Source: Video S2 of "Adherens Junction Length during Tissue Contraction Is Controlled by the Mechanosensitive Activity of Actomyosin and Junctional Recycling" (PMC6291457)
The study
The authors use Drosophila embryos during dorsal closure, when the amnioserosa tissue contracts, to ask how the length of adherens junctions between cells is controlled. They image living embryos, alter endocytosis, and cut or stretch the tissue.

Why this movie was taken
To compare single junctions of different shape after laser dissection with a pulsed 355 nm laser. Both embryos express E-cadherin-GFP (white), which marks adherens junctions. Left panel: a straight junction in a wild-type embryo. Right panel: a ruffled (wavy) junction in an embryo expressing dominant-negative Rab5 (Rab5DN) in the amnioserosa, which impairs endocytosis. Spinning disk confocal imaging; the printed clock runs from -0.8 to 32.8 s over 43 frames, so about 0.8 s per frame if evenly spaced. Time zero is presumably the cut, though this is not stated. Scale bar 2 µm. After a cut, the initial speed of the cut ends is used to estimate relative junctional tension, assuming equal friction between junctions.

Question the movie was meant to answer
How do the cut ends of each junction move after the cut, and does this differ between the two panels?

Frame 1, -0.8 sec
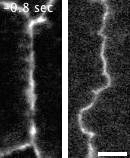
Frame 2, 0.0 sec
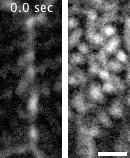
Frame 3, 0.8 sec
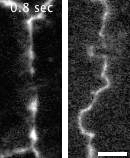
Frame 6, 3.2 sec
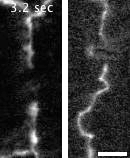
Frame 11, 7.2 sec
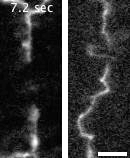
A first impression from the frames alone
Both Rab5DN cut ends swing toward the same neighbouring cell, and one stump forms a new kink. Before the cut, the line through the future cut site ran fairly smoothly. Within the first seconds after it, the segment behind one cut end tilts the other way and meets the rest at a kink that was much weaker before. The opposite stump's returning tip is also tilted toward the same side and ends roughly half a micrometre sideways of the old path. This sideways motion is comparable to the lengthwise motion and is missed by a one-dimensional recoil measure. Inference: the cell on that side has cortex that pulls on the junction, so a ruffled junction could be slack along its length and still be loaded across it. Its bends may be held by such sideways pulls.

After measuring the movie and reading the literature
Cut wavy junction folds, then shifts sideways
In one movie of a wavy contact line between two fly embryo cells cut by a laser, one loose end folded at an existing faint corner within a few seconds, and over the next half minute both loose ends shifted by up to about 0.3 micrometres towards the same neighbouring cell, for a reason the movie cannot show.

What moves the cut ends sideways cannot be told from this movie: only E-cadherin is imaged, in one Rab5DN cut. What can be seen is a fold, then a slow one-sided shift.

The lower stump had a faint corner of about 160-179° before the cut. It closed to about 130-145° by 0.8 s and about 117° by 1.6-4 s, and stayed there. Meanwhile the kink moved 0.42 µm lengthwise and 0.14 µm left, the foot 0.13 µm lengthwise, and the tip lay 0.12 µm right of the old line. A frame-1 template gives the same signs. So the stump shortened and folded; it did not first swing right, as a stored pull from the right-hand cell predicts. I also tested whether the chain slides along its own contour. It does not clearly do so: displacements lie 4-34° off the contour and the kink moves 0.17-0.25 µm across it. Lengthwise release with anchoring near the tip remains an inference, at even odds.

Over the next half minute everything moved right. Removing a shared 0.12 µm leaves about 0.29 µm at the lower tip, 0.17 at the kink, 0.14 at the apex, about zero at the foot, and 0.25 µm at the upper bend. Other drift references change this little. The residue is centred on the cut. In wild type the sideways motion is mostly shared with the vertex by 14 s, although it reaches 0.38 µm gross later. The upper stump's tilt is partly a corner present before the cut, and its tip is faint. The scar reaches somewhat further right, so an uneven cut or wound response is as plausible as a pull by the right cell; so is a pulse unrelated to the cut.

Neither other movie opened shows a cut. Fig 1D prints a second Rab5DN cut. Its lower stump also kinks, with the end about 0.5-0.6 µm to the right by eye; its upper stump straightens without a clear sideways move. The kink is thus 2 of 2 visible cuts, the shared swing 1 of 2, out of 43 made.

The paper tracked tips in two dimensions but does not separate direction in the text and figures checked. Its nearest relative is perpendicular movement after cutting wavy, low-recoil Xenopus junctions, attributed to medial-apical actomyosin. What is left is a hinge-like fold and a one-sided shift: a modest caution for reading recoil speeds of ruffled junctions.

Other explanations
- Standing pull by the right cell that also holds the bends (first reader). For: net rightward residue on both stumps, decaying with distance, robust to drift reference; smaller in WT at about 10-14 s. Against: kink and apex first move left; the residue grows over about 3-30 s; the Fig 1D upper tip shows no sideways move. About 0.2 for the slow phase.
- Asymmetric cut or wound response. For: scar from x about 90 to 119 across a junction at x about 102. Against: the tips pass the scar's centre and the scar itself is immobile, so it may not mark the tissue wound. About 0.3.
- Cell pulse or tissue motion unrelated to the cut. For: field shift 0.12 µm; WT shifts sideways with its vertex. Against: cut-centred gradient. About 0.3.
- Release of compression (buckled beam). For: the Fig 1D upper stump straightens. Against: both lower stumps fold. Low.
- Whole-field drift alone: rejected, 40% of the slow kink motion.
- Focus change: not excluded for the faint upper tip. Bleaching: rejected.

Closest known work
- PMC6424563 (opened at passages; Xenopus). Nearest. Same: anillin-overexpressing cells have wavy junctions, low lengthwise recoil, and movement perpendicular to the junction after cutting, attributed to medial-apical actomyosin; perpendicular separation was only slightly, not significantly, above control. Different: the two membranes splay apart, whereas here a stump folds and shifts to one side. It also notes that wavy junctions can mean unbalanced high or uniform low tension.
- PMC11175506 (opened at passages; Drosophila histoblasts). Same: folded junctions cut by laser. Different: hardly any relaxation, read as dissipated buckling with junctions coupled to the cell medium.
- PMC6291457 (source, opened): same cuts, direction not analysed.
- Not opened, abstract openings only: PMC10366990, PMC3174941, PMC11518831.
Left as new: only the hinge-like fold of one stump and the one-sided, cut-centred shift in the amnioserosa, unexplained.

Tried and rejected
- Retraction along the contour: tested and not supported; withdrawn.
- Whole-field drift as sole cause: rejected with several references.
- Template bias: a frame-1 template gives the same fast signs.
- Bleaching, repeated frames: rejected.
- WT 0.38 µm shift as a full counterexample: weakened, since the vertex moves with it.
- "Missed by a one-dimensional measure": rejected.
- Fig 1D as the same junction: rejected on shape. It could not be measured in code (no figure file in the sandbox), so its distances are by eye.
- Failed: ridge trace jumps to the scar at y 45-60; late WT lower-blob and Rab5DN bottom templates are edge-limited.

